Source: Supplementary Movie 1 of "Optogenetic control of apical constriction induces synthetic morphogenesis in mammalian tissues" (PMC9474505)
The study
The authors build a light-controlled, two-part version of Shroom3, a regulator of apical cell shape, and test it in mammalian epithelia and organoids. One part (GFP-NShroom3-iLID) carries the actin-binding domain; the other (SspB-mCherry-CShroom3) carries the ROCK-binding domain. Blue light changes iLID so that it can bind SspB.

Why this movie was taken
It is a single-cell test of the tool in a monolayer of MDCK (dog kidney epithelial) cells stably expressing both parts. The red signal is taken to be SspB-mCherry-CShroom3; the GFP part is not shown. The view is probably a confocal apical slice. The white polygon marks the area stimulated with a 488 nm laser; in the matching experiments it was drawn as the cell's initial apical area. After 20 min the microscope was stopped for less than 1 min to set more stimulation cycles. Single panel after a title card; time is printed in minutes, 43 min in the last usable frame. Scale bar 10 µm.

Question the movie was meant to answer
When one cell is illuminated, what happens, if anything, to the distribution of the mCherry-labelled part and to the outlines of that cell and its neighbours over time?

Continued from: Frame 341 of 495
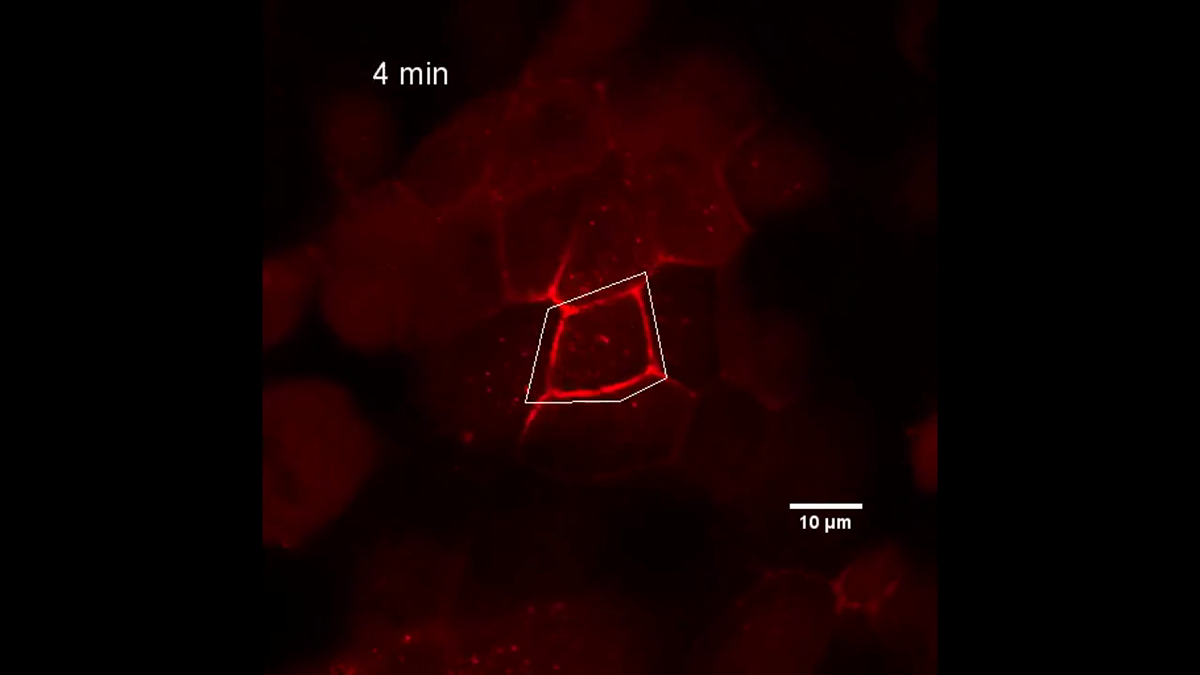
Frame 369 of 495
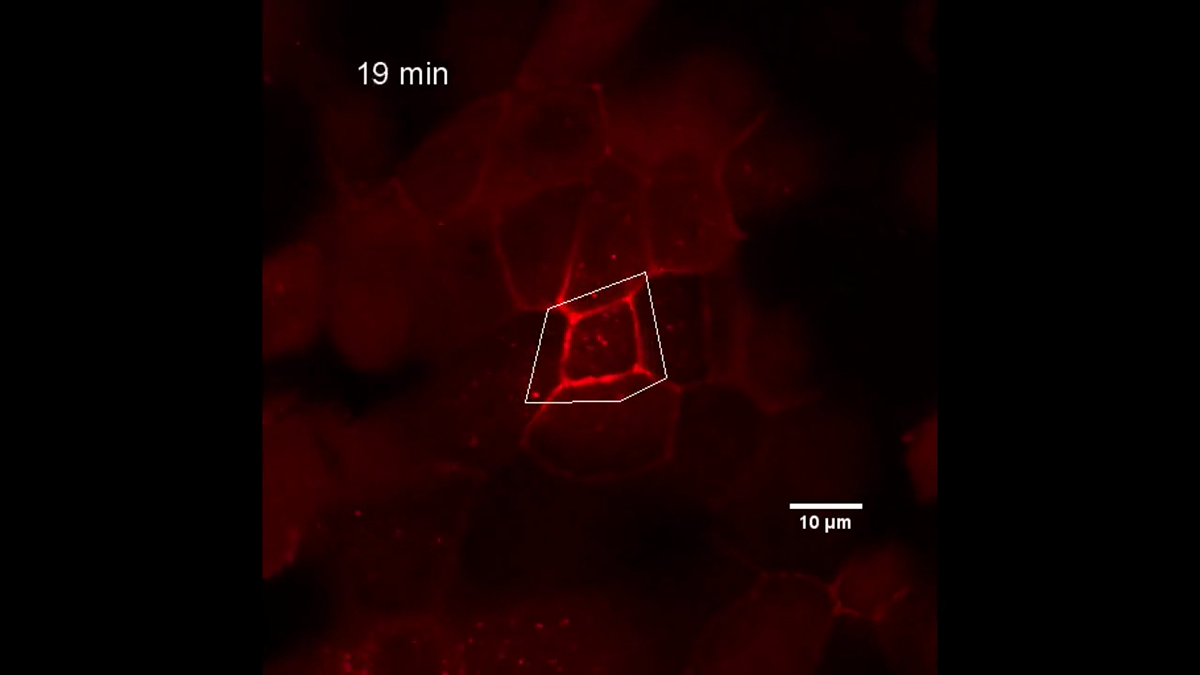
The illuminated cell is tightening its whole apical ring. This is the replay of 4–19 min, so it adds detail, not a second response. All four edges shorten by roughly a fifth to a quarter by my estimate, and area again falls by about 40%. The cell keeps four sides and loses no contact, so this is apical constriction rather than a neighbour exchange driven by one shrinking junction. That fits SspB-mCherry-CShroom3 lying around the whole perimeter, probably with myosin pulling all along it.

The corner facing the far-left lower neighbour moves in first. As it does, the contact behind it lengthens while its outer end barely moves, so adhesion is holding and adjoining cells are being stretched.

The sides take turns. The left edge moves in about 1.5 µm by 12 min and then holds, while the right edge moves little until about 12 min and then comes in by just over 1 µm. Neighbour resistance may shift from one side to the other as each is stretched. The upper edge steps inward abruptly at 18–19 min, when rounded cells on the left also change appearance, so part of that last step may be a focus or height shift. The gradual shrinkage before it does not depend on it.

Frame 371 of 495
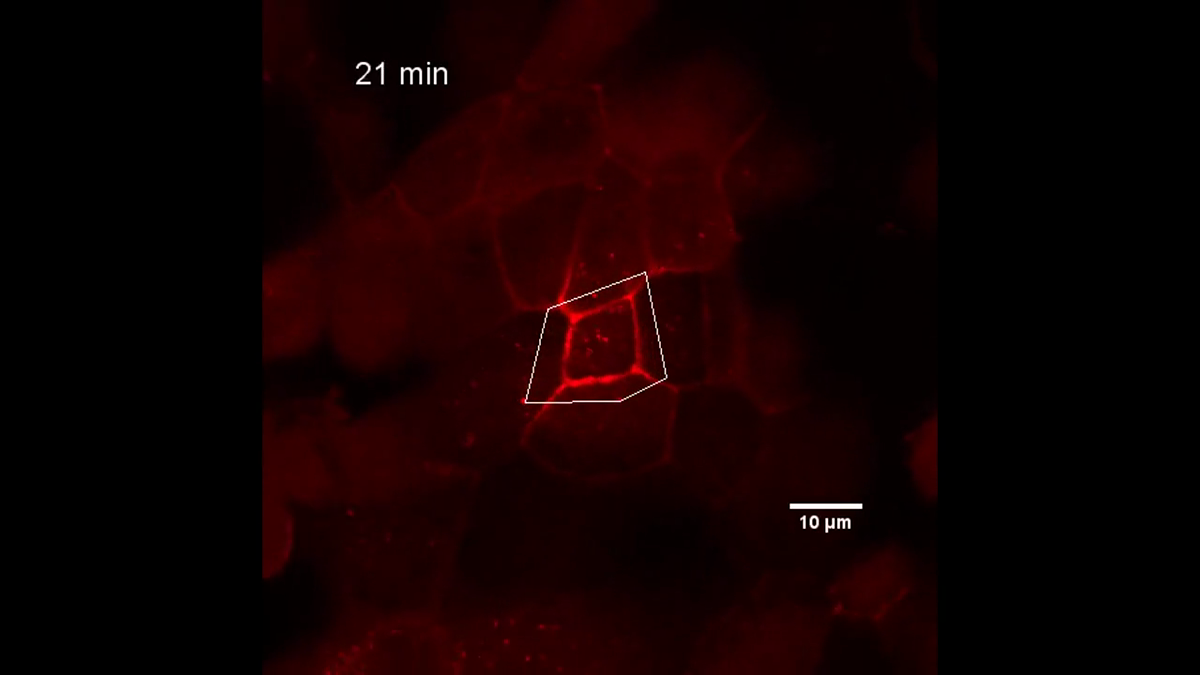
The illuminated cell releases and recaptures SspB-mCherry-CShroom3 around the stimulation pause. This is the same 20 min cycle replayed, not a second test. The restored belt is again strongest along the lower edge and at the corners, so its binding sites probably stayed in place: NShroom3-iLID on junctional actin sets the pattern, while light sets occupancy. The rim left at 20 min is mostly somewhat stronger than the original resting rim. Incomplete release is therefore likely, since iLID has an off half-time of about 20 s in other cells [PMC10393062] and the pause lasted under a minute, although a denser, shortened belt could also hold more protein.

The corners barely move, so the constricted apex tolerates this brief loss.

Distant contacts keep their sharpness as the belt fades, then those of the far lower-right cell blur as it recovers. Focus or height therefore shifted after the release, and cannot explain it.

The central puncta mostly dim and then brighten again with the belt, so some may hold light-recruited protein, perhaps on apical actin.

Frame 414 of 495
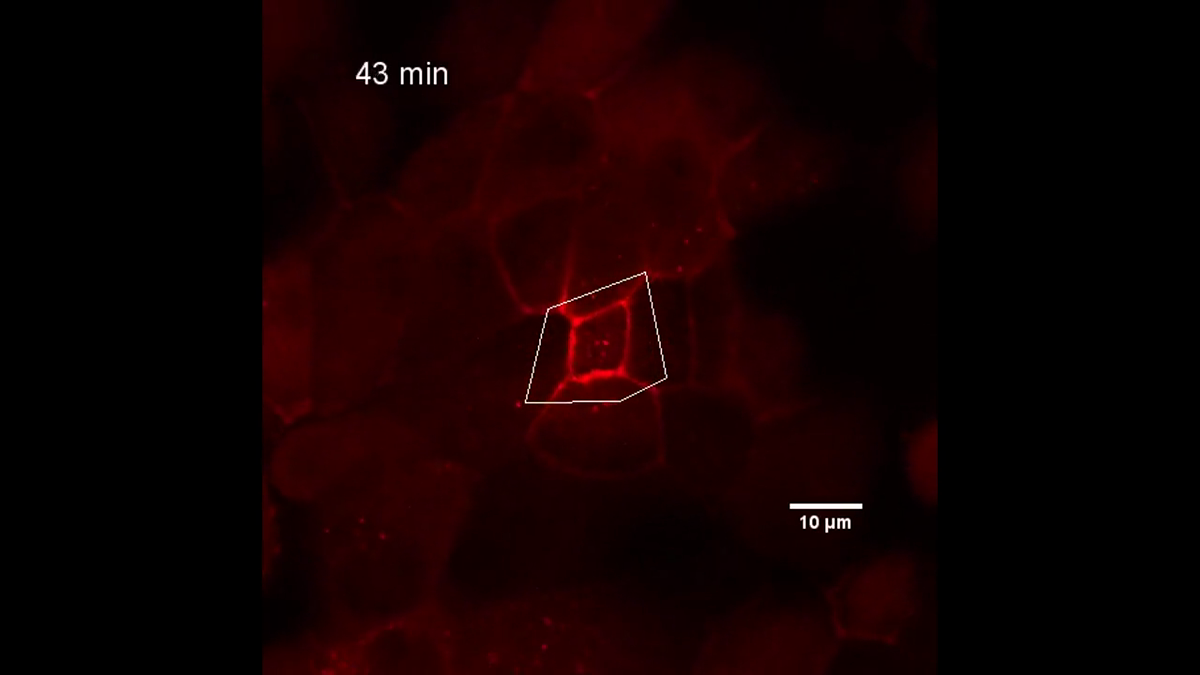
The illuminated cell pauses, constricts again and then stops. This is the replay of 21–43 min, so it adds detail, not a second test. Its area is level until about 25 min, falls by about 30% by 39 min, and stays flat to 43 min. Shortening is uneven: the lower edge loses about 30% of its length and the others roughly 10–20%, while the side facing the right-hand neighbour moves in about 1.5 µm. SspB-mCherry-CShroom3 still surrounds the apex, so uneven resistance from neighbours is a likelier cause than lost recruitment.

Both borders of the right-hand neighbour shift by similar amounts, so that cell is mostly carried along, while the cell below narrows. The strip-like cell beyond the right-hand neighbour widens by about 1 µm, because its near border is drawn toward the target while its outer edge lags. Force evidently passes through intact contacts to at least one cell beyond, which takes up part of the strain.

The dark gap between rounded cells to the left closes mainly by 25 min, through spreading or a height or focus shift. The target's main late shrinkage follows that change, so drift alone is an unlikely explanation for it, though it may have masked some movement during the stall.

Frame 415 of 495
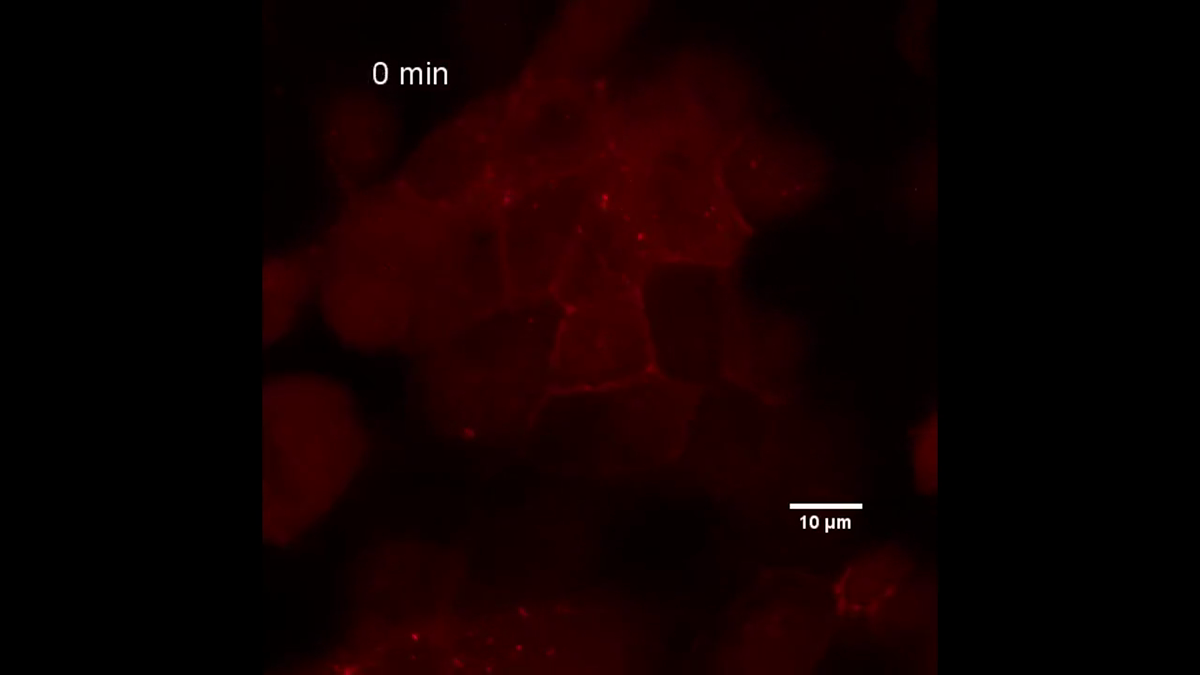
The epithelium has not relaxed here: the clock is back at 0 min, so this is a third showing of the resting monolayer and gives no information on recovery after light.

Set against 43 min, the target cell's apical edges have not shortened equally. Its lower edge, which carries the strongest SspB-mCherry-CShroom3 belt, roughly halves from about 14 to 7 µm. The left edge, with the next strongest belt, loses about a third and the upper edge about a quarter, while the right edge, with the weakest belt at the end, loses only 10–20%. More recruited protein may mean more ROCK and myosin activity, so the edges that recruit most contract most. However, a shortening edge also concentrates its protein, and the narrowing cell below may simply resist less. The upper edge is barely visible at rest, so this ranking is tentative.

The rounded, smooth-edged cell at far left looks flatter and dimmer at 43 min, far from the light, so a change in tissue height or focus remains part of the overall difference.

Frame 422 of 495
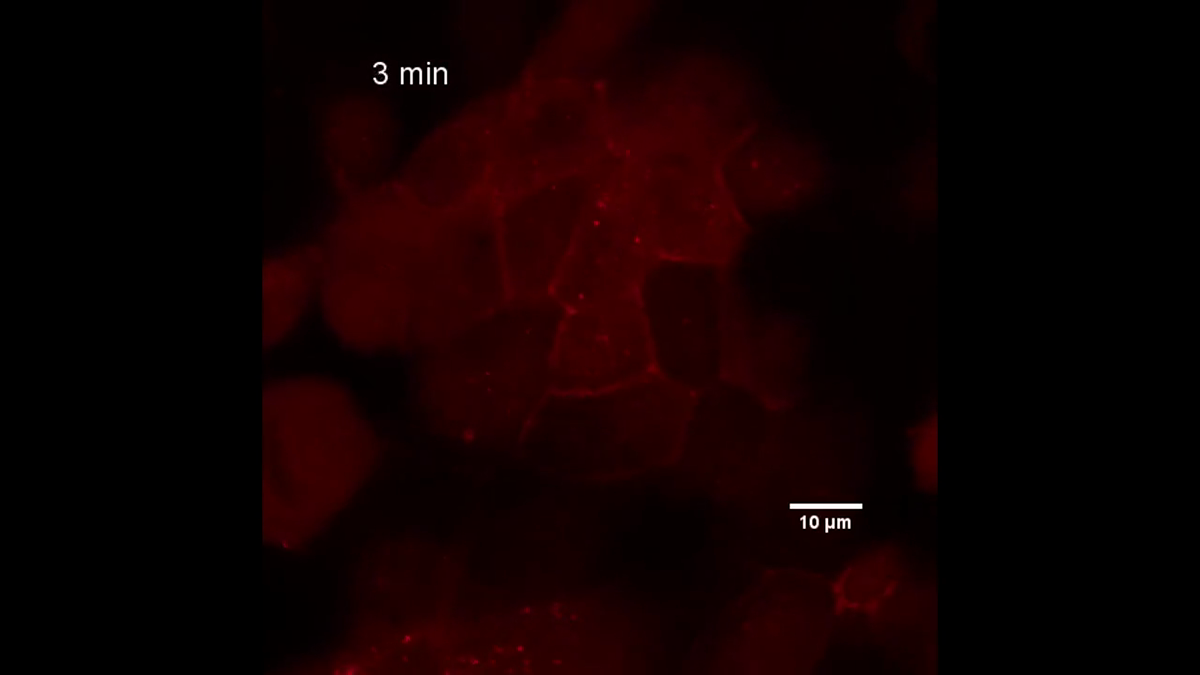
The epithelium is at its resting balance again, in the third replay of the minutes before stimulation. The target cell keeps its corners, wide apex, weak SspB-mCherry-CShroom3 rim and cytoplasmic haze, so this pass adds no independent evidence that the resting state is stable.

It does strengthen the case for a height or focus shift at 3 min. The large rounded cell at far left widens by about 1.5 µm in the same abrupt step, between two images both marked 3 min, that sharpens contacts around the target and brings out more of the cell below. Light-driven binding would not readily enlarge a distant cell so fast. The image plane probably now cuts the domed cell nearer its base.

The target's outline hardly changes through this step, probably because its lateral walls are fairly upright here. A shift this size would therefore not produce the later loss of about half its apical area, although a larger one could still bias that estimate.

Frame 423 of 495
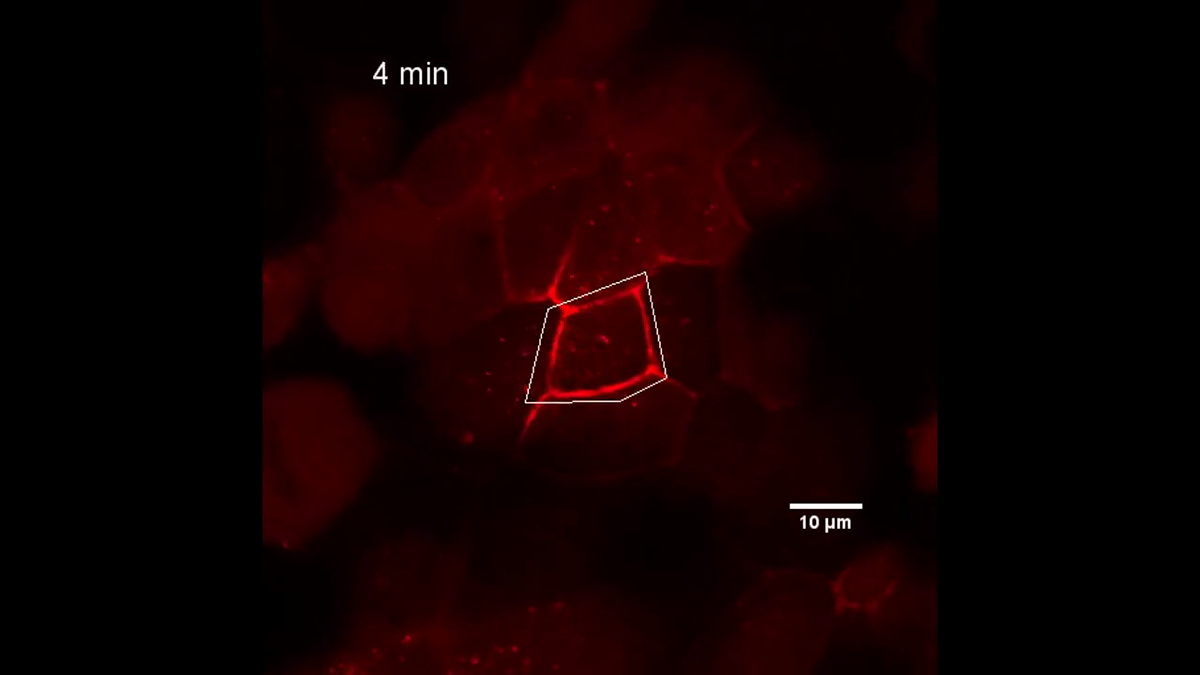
The illuminated cell loads SspB-mCherry-CShroom3 onto its junctional belt before it changes shape. This is the third showing of the 4 min event, so it confirms the same response and adds no new test.

Within the cell, the recruited protein lines the perimeter and corners, while the apical interior stays at about its resting level apart from a small central cluster that brightens. GFP-NShroom3-iLID is therefore probably concentrated on junctional actin, which would favour purse-string tightening over contraction of a medial actin network, although a slice just below the apical surface could miss a medial pool, and a small medial gain could be offset by loss of cytosolic protein.

Beyond the cell, contacts leaving its two left-hand corners brighten strongly, most of all close to the lit area, but the two that border the very dim right-hand neighbour gain less than half as much. Spread thus seems to depend on both distance from the light and the protein available in adjoining cells, which fits recruitment of neighbours' own pools. The corners hold position, so force has yet to move them visibly.

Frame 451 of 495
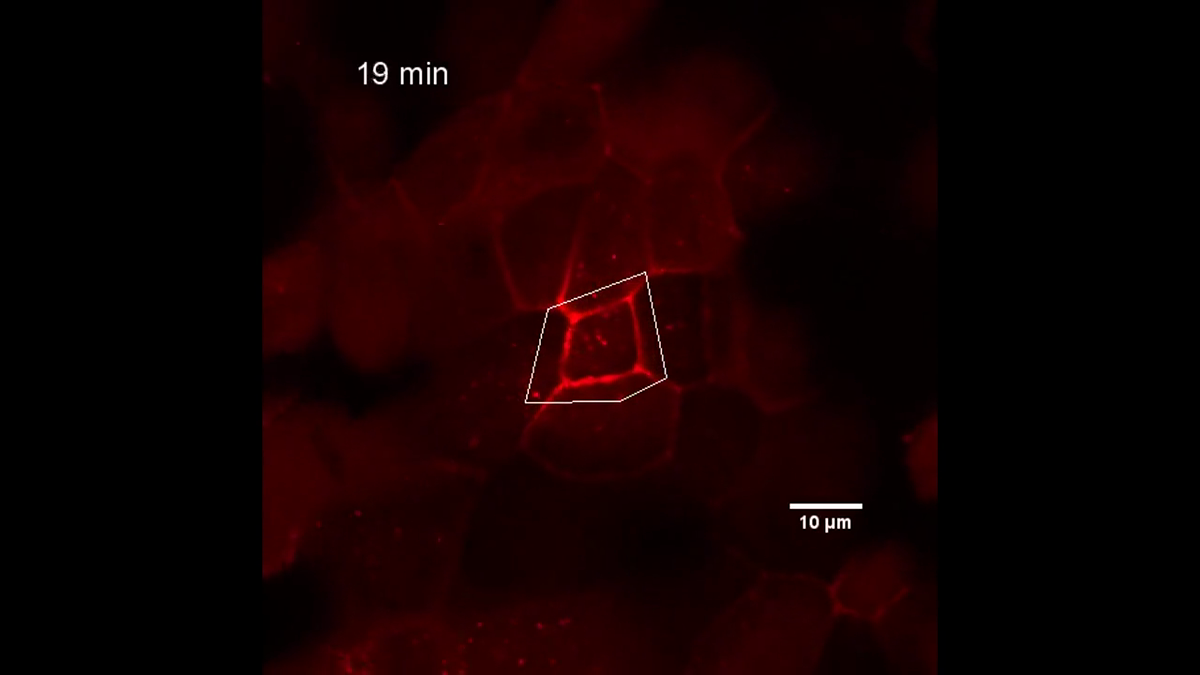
The illuminated cell is constricting its apex and pulling its neighbours inward. This third showing of 4–19 min adds detail, not a new test. The apical area again falls by about 40% while SspB-mCherry-CShroom3 stays on the belt.

The replay shows how far the pull reaches. Junctions of the cells above shift roughly 1–1.5 µm toward the target, but a vertex near the top of the cluster barely moves, so intervening cells probably stretch and absorb the displacement. Below, resistance differs: the contact leaving the lower left corner lengthens by about 2 µm and dims, whereas the one at the lower right is mostly carried inward, narrowing the top of the cell below. Dimming may reflect dilution along a stretched junction, bleaching or a height change.

Faint contacts far to the lower left emerge from about 11 min, so a change in focus or tissue height overlaps the earlier shrinkage as well as its last minutes. The converging motion of the junctions still argues for real traction.

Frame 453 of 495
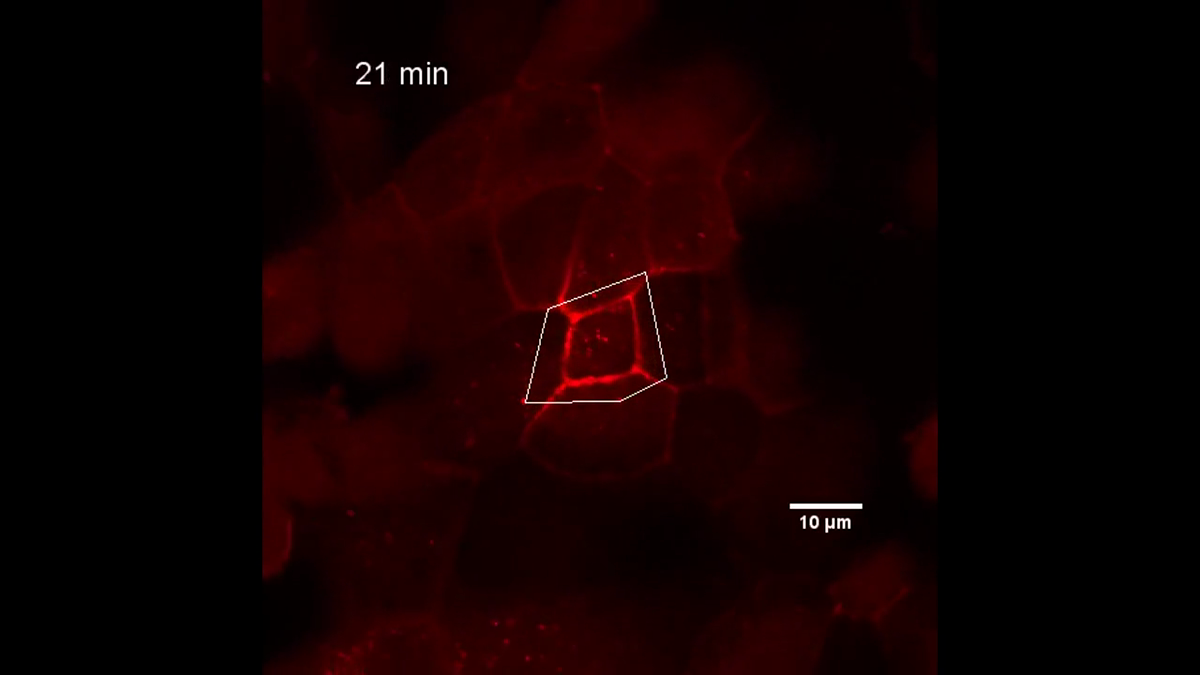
The illuminated cell loses and regains its tethered SspB-mCherry-CShroom3 around the 20 min pause. This is the third showing of one cycle, so it adds detail, not a new test.

The pause separates two junctional pools. Protein on the belt and on the contacts leaving the two left-hand corners largely disappears in the dark and returns by 21 min, so holding it there needs light. Contacts farther out, such as the outer border of the upper-left neighbour and the far and right borders of the cell below, change much less. They probably carry the light-independent pool already seen at rest. Light dependence thus fades within roughly one cell's width of the target, as expected for scattered light or lit iLID diffusing within neighbours.

The belt refills strongest along the lower edge and at the corners, suggesting that NShroom3 anchoring sites survived. The apex neither relaxes nor visibly narrows, so shape responds more slowly than binding.

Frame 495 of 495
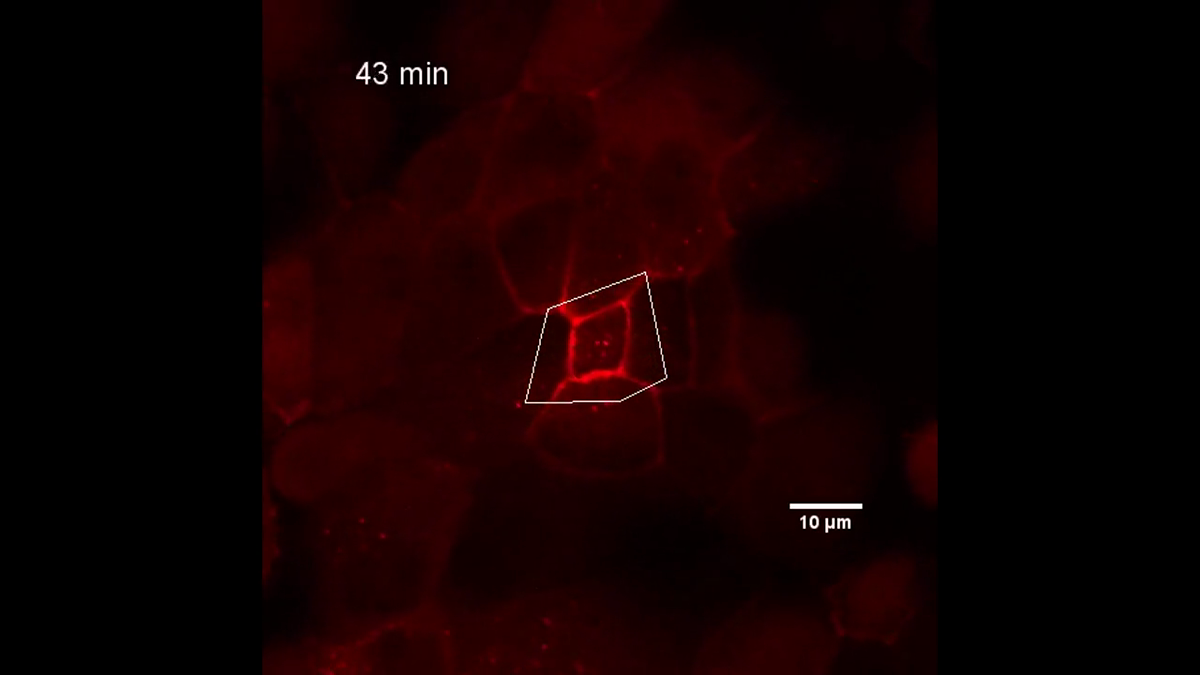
The illuminated cell resumes constricting after a stall and then holds a small apex, while SspB-mCherry-CShroom3 stays on its belt. This third showing of 21–43 min adds detail, not a new test. Area is flat to about 25 min, falls from about 92 to 65 µm² by 39 min, then stays there. A persistent belt with no further shrinkage suggests that contractile force and resistance have come to balance, or that myosin activity is limiting.

The direction of shortening has changed. Before the pause the lower left corner led; now it moves about 1 µm, while the lower right corner moves in by about 2 µm. Both sides keep their belt, so the stretched left-hand neighbours probably now resist more, while the right-hand neighbour and the cell below still yield.

The dark gap far to the left closes mainly by 25 min, while the target's area is level. That change is thus unlikely to drive the later constriction, though it may disturb the reading of the stall.

Overall, recruitment takes about a minute and constriction tens of minutes. Without an unstimulated or single-component control, or a long dark period, ROCK dependence and shape recovery remain untested here.

